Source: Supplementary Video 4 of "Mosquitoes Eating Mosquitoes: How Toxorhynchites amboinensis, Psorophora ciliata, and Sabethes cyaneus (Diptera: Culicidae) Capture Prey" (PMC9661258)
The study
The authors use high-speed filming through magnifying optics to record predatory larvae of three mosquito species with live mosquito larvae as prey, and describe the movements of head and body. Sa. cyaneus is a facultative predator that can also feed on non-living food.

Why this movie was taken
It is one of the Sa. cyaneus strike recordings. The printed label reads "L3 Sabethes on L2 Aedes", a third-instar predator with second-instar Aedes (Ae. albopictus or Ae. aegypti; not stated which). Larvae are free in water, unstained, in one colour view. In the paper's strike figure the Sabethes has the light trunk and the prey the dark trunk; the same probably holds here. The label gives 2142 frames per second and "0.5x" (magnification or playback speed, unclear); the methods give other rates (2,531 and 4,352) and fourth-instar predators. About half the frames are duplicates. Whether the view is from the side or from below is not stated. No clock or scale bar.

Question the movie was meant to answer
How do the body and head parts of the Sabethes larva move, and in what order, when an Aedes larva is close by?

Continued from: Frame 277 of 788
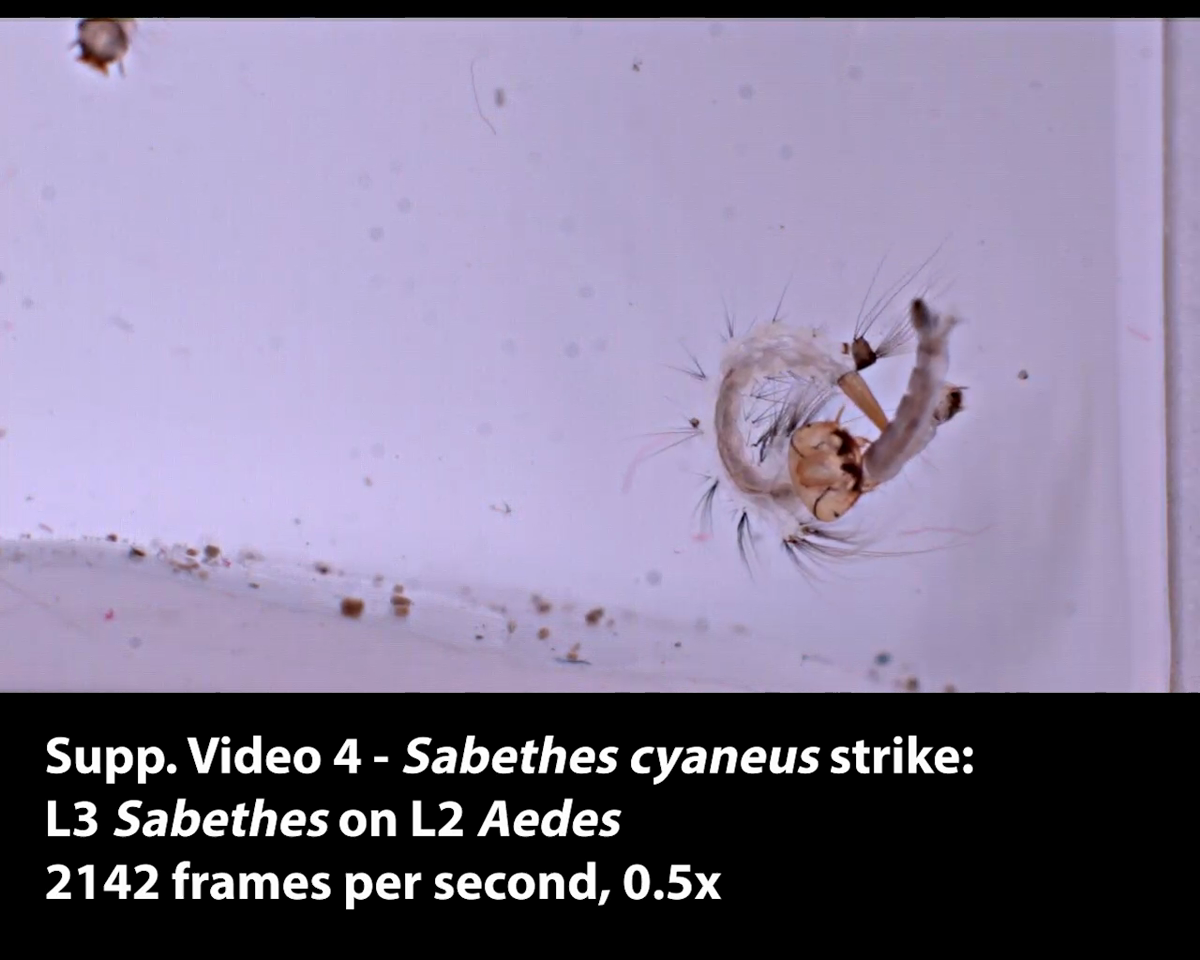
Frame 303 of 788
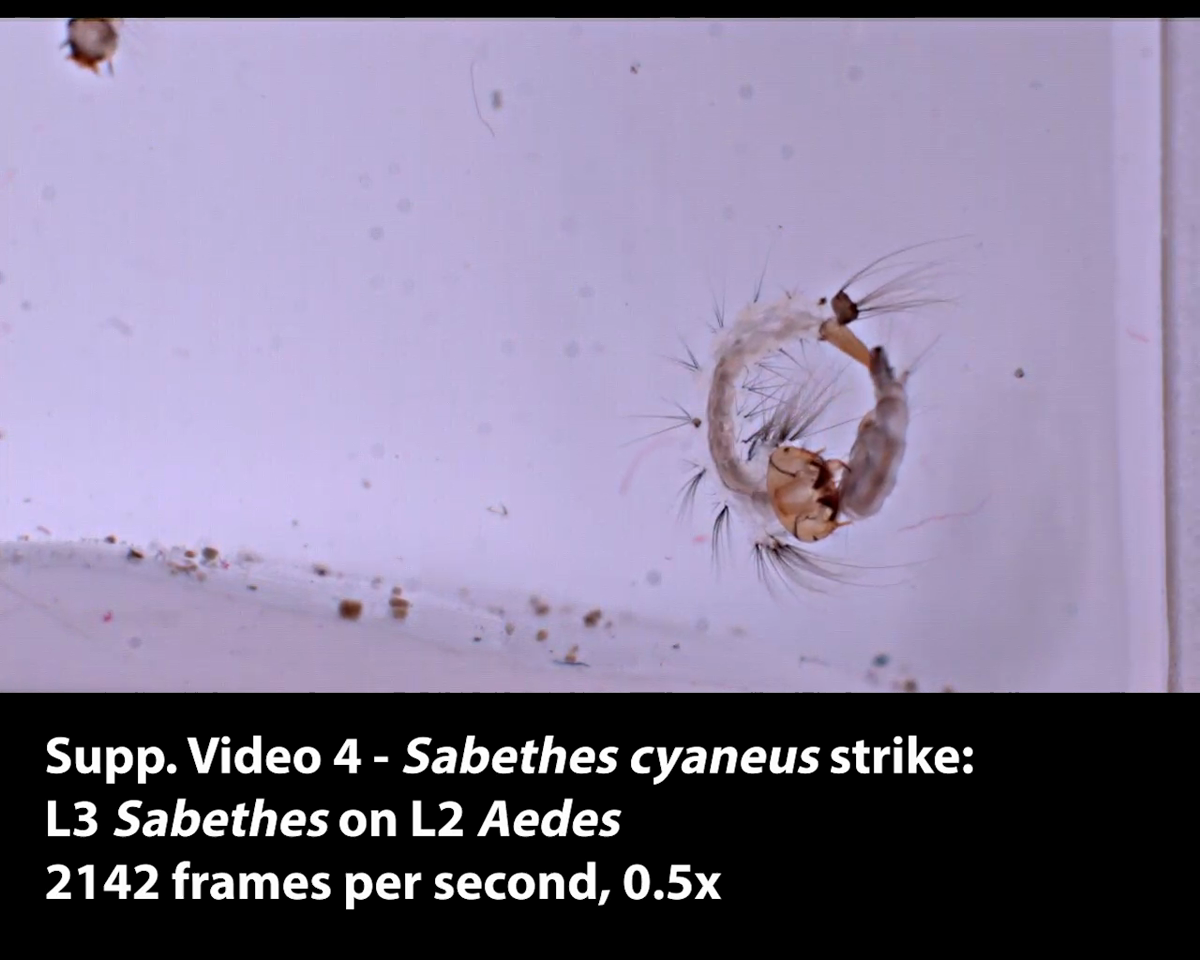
The Sabethes opens its ring while keeping the prey at its mouth, so restraint seems to be passing from the curled trunk and siphon to the mouthparts. Its head moves steadily away from the tail base, about doubling that gap, probably as the inner-side muscles relax and the trunk's elasticity and fluid pressure widen the curve. The folded middle of the Aedes travels with the head rather than staying with the siphon. On the siphon side a maxilla-like process remains stretched forward, its dark hooked tip curving onto the near edge of the prey's trunk throughout. Both observations strengthen the case for a grip by the maxillae, although the tip cannot be seen to pierce and the opposite hook is now behind the prey.

The Aedes swings its tail back inward until it overlaps the siphon, whose overlap thus shifts from the prey's mid-trunk to its tail end. Its head slips out of view behind its own trunk, so the animal is probably rolling or folding further around the grip, by its own effort or pulled by the predator. At the printed rate, allowing for repeats, this takes about 6 milliseconds, without any sudden jerk.

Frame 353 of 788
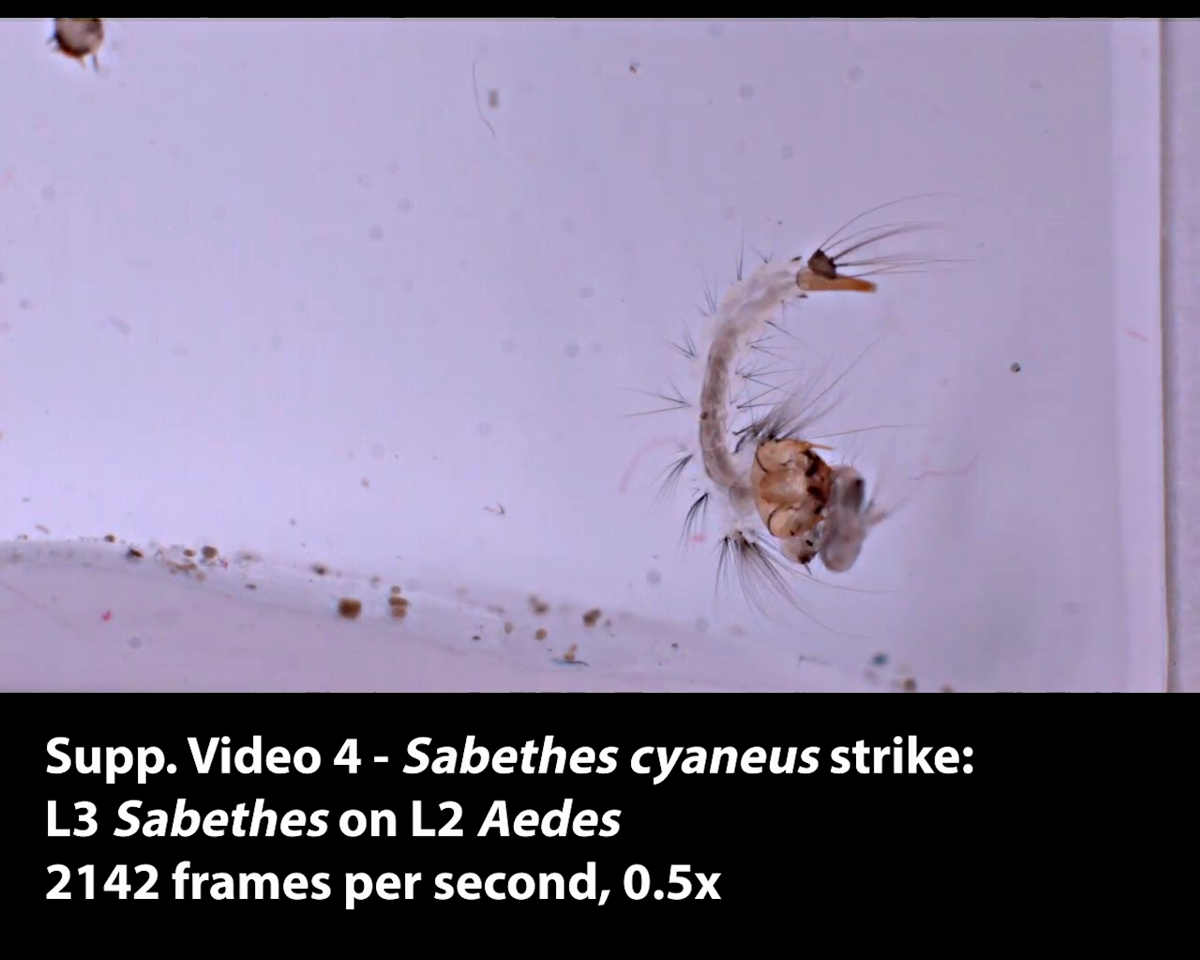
The Sabethes now holds the Aedes at its mouth without help from its tail. Early in this interval the siphon comes clear of the prey's tail end, and it then swings outward by roughly 45 degrees as the trunk opens from a near-ring to a C. Despite that release, the prey's middle stays against the predator's mouthparts. For most of the interval the hooked maxilla-like process still curves onto the prey's trunk, until the prey's turning body covers it. Siphon pinning is therefore ruled out as the present restraint, and a grip by the mouthparts is the best explanation, though its depth and any wound are not visible. The inner-side muscles of the hind segments are probably relaxing, perhaps with outer-side muscles helping to straighten them.

The Aedes keeps turning about the held region. Its hind trunk appears to shorten until its siphon overlies its own body, probably because it is folding or tilting along the line of sight, while its head re-emerges beside the predator's head. Its own struggling or manipulation by the jaws could drive this. Allowing for repeats, this takes about 12 milliseconds at the printed rate, so release is slower than the strike.

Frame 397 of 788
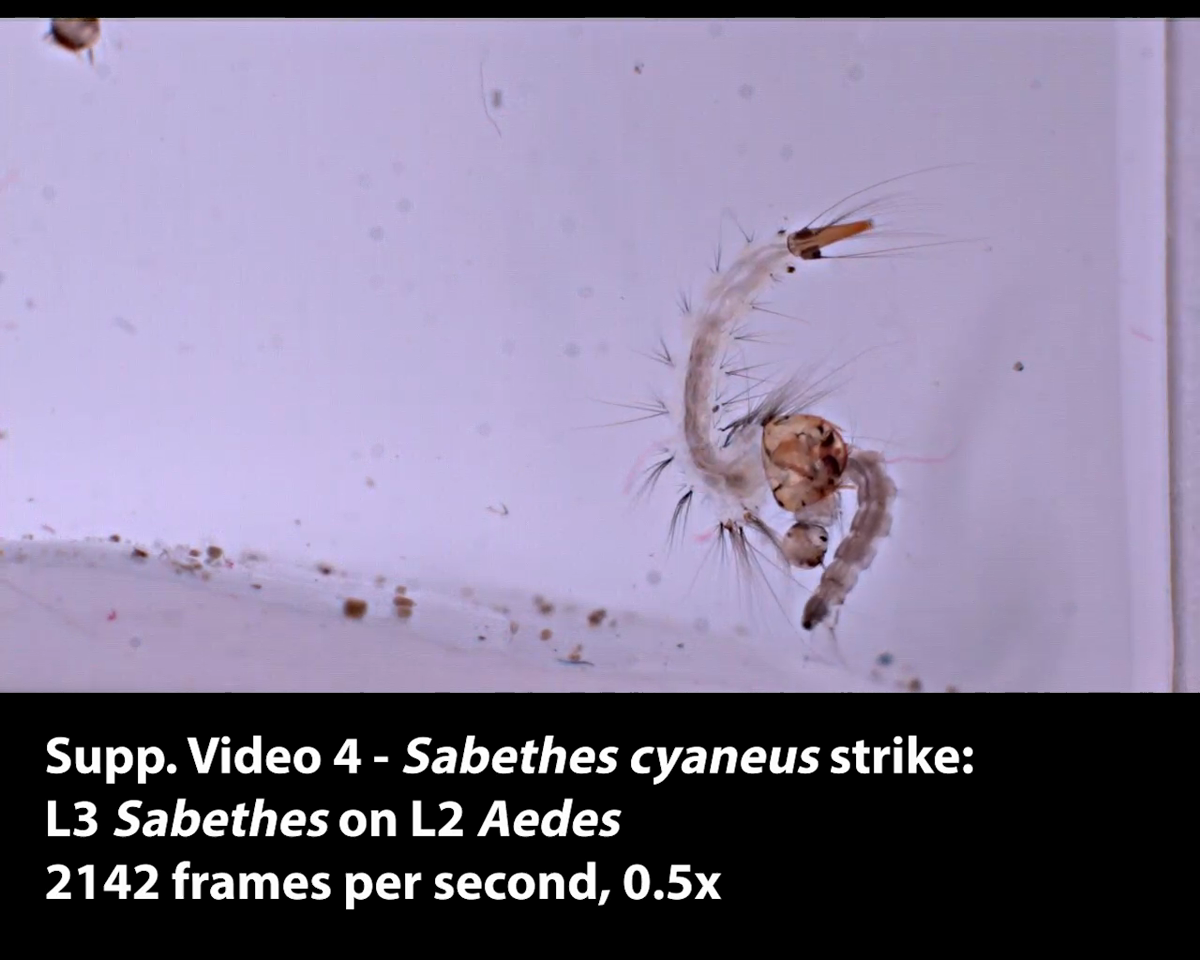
The Sabethes keeps its jaw hold while the Aedes unfolds, so the capture survives a renewed struggle with no tail support. The prey's hind trunk extends steadily from a compact fold to a long, segmented arc with its tail pointing away. This supports the earlier reading that it was foreshortened. Its own trunk muscles probably drive much of the unfolding, with rolling or elastic recoil contributing.

The Aedes head separates from the edge of the predator's head while its front body still passes behind or against it. With so much abdomen now free, the grip is probably nearer the thorax or front abdomen than the middle, as I had put it. The jaw tips and any wound remain hidden.

The Sabethes trunk opens only slightly, but its siphon tilts outward by roughly 25 to 30 degrees and its tail base appears to roll, probably through continued relaxation and uneven segmental muscle pull. At the printed rate, allowing for repeats, this takes about 10 milliseconds.

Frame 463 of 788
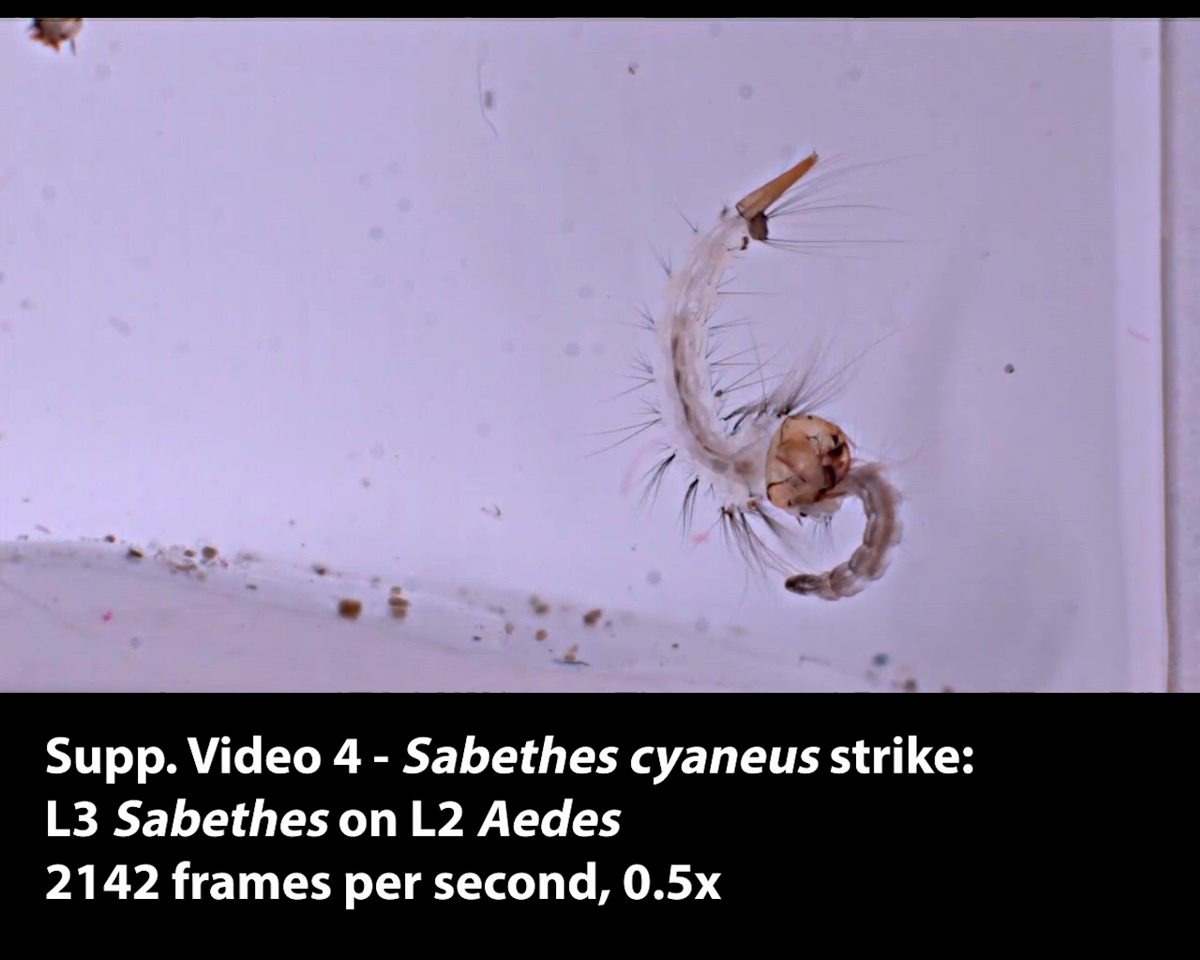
The Sabethes keeps its jaw hold while the Aedes curls around the gripped region. Over roughly the first half of the interval the prey's hind trunk flexes until its tail crosses near its own head, then stays hooked. Its longitudinal muscles on the inner side probably drive this. The curl reverses the earlier unfolding, so the prey still seems able to struggle, but it gains no separation from the predator's mouth.

Later the Aedes head and front body draw back behind the predator's head, until the prey's head is hidden. The prey may be pivoting around the grip, or the jaws and a slight roll of the predator's head may be pulling it round. Being hidden is not evidence of swallowing, and no wound is visible.

The Sabethes trunk keeps opening, its head-to-tail gap widening by about a fifth as the siphon tilts outward by roughly 25 degrees. This steady release, over about 15 milliseconds at the printed rate allowing for repeats, fits continued muscle relaxation and confirms that the hold does not need the tail.

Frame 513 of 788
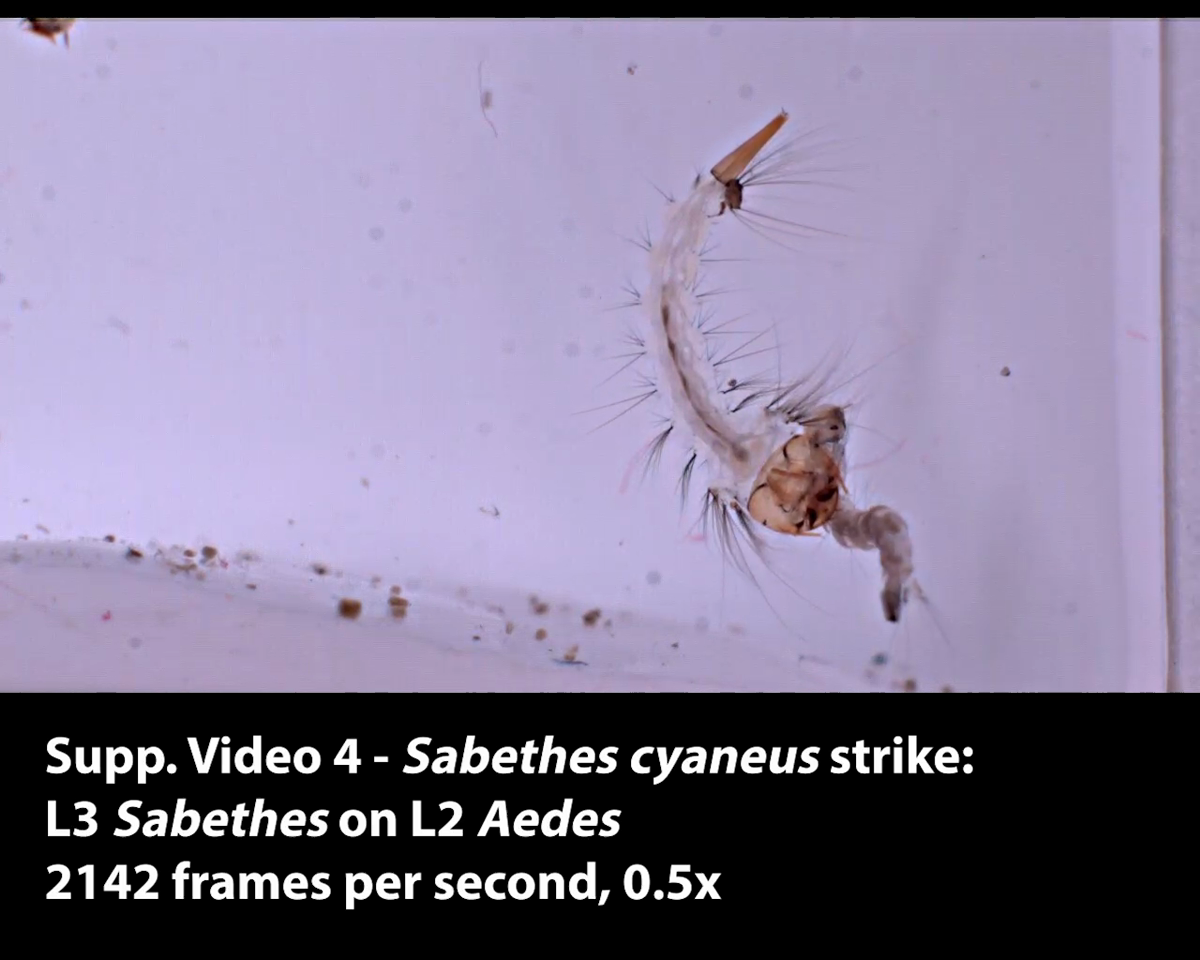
The Sabethes keeps its jaw hold while the Aedes reverses its curl. The prey's hind trunk unhooks steadily, its tail swinging away from the predator until the abdomen is almost straight, then bending sharply partway along. Its own trunk muscles probably drive this, as in the earlier unfolding, with elastic recoil helping.

Midway through, the prey's head reappears on the opposite side of the predator's head and then projects further. Its disappearance was therefore concealment, not swallowing. With head and abdomen emerging on either side, the prey lies across the mouthparts, which supports a grip near the thorax or front abdomen. Less abdomen shows as the head emerges, so the body may be shifting across the mouth, though tilting could look the same. The predator's head also turns slightly, so the jaws may be repositioning the catch.

The Sabethes trunk keeps straightening, widening the head-to-tail gap by about a fifth, with little further siphon tilt. At the printed rate, allowing for repeats, this takes about 12 milliseconds.

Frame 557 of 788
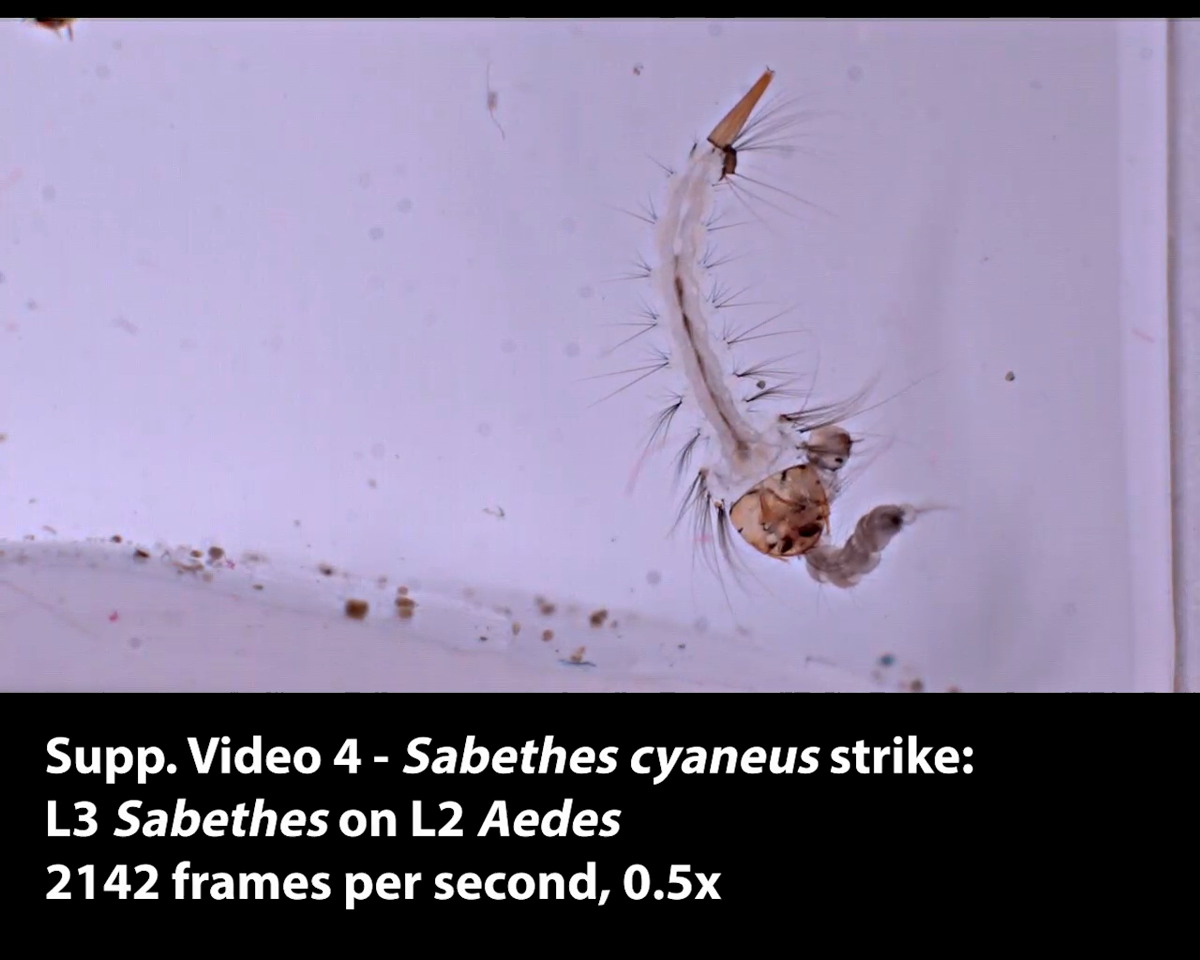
The Sabethes keeps its jaw hold while the Aedes bends its abdomen again, still struggling but gaining no separation from the mouth. The prey's tail sweeps steadily through well over a right angle, turning its earlier downward kink into a curve toward its own head. Longitudinal muscles on the inner side of that curve are probably shortening as those on the other side relax, though drag and elastic recoil may shape the swing. This continued side-to-side bending suggests that the grip has not stopped the prey's trunk muscles from working.

The prey's head remains beside the predator's head and rolls slightly, with a little of its front body showing between them. Both ends of the prey still project from the mouth region, so there is no sign of swallowing. The jaw tips and any wound stay hidden.

The Sabethes trunk straightens further, widening its head-to-tail gap by roughly a sixth, while its head turns slightly with the catch. Allowing for repeats, this takes about 10 milliseconds at the printed rate.

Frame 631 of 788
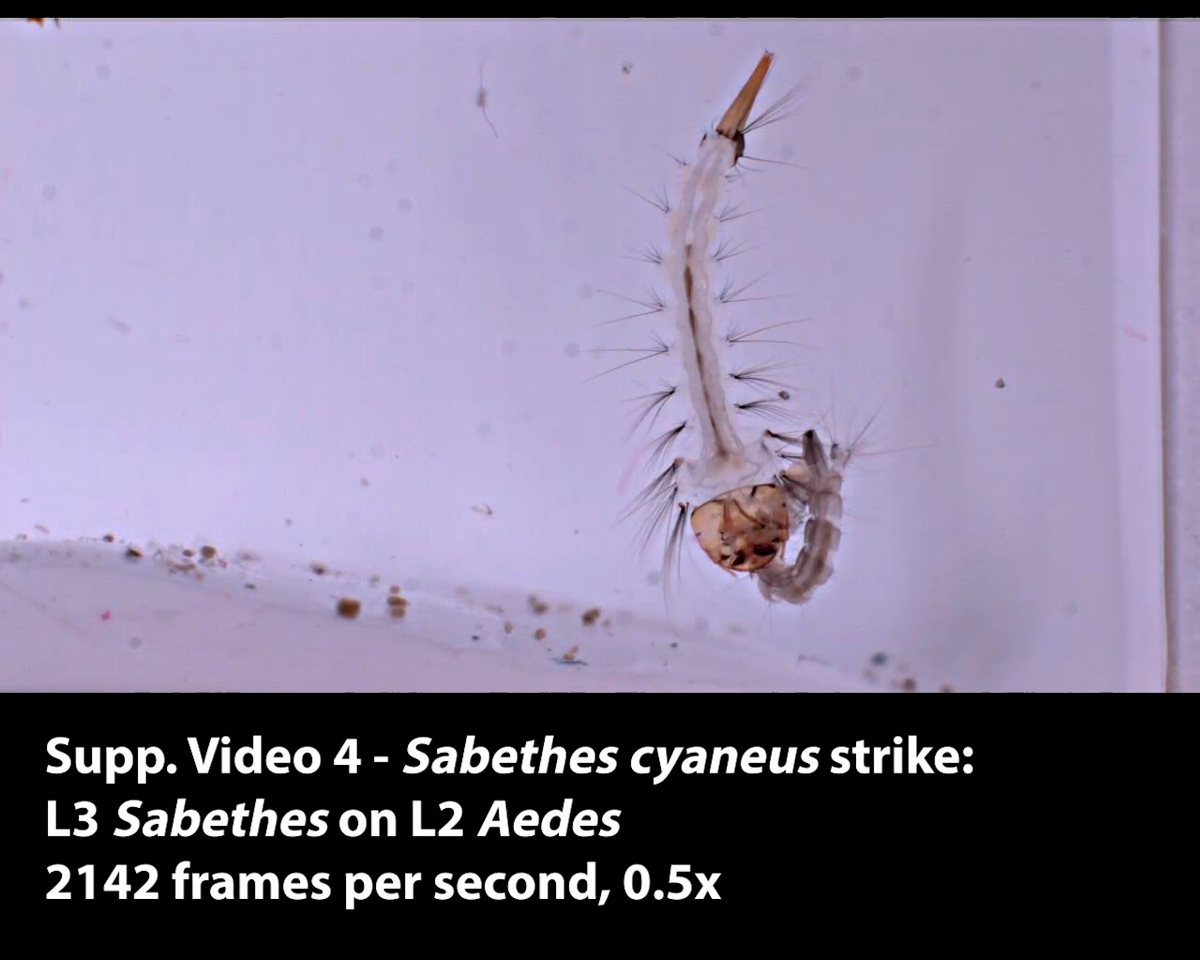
The Sabethes keeps its jaw hold while the Aedes completes the bend begun earlier, curling its abdomen up beside the predator's head. In the first half of the interval the prey's tail swings in to cover its own head. It then slows, and the siphon and tail end creep on toward the predator's thoracic setae. Sustained shortening of the prey's inner-side longitudinal muscles probably drives this. More abdominal segments come into view, so the trunk is probably also tilting or rolling into the plane, not truly lengthening. The prey can apparently still bend, but the curl frees nothing: its body still leads back to the predator's mouthparts, where jaw tips and any wound remain hidden.

The Sabethes trunk straightens a little more, its head swinging further into line with the body and carrying the prey along. The head-to-tail gap grows by less than a tenth over about 17 milliseconds at the printed rate, allowing for repeats, so recovery from the strike curl is slowing.

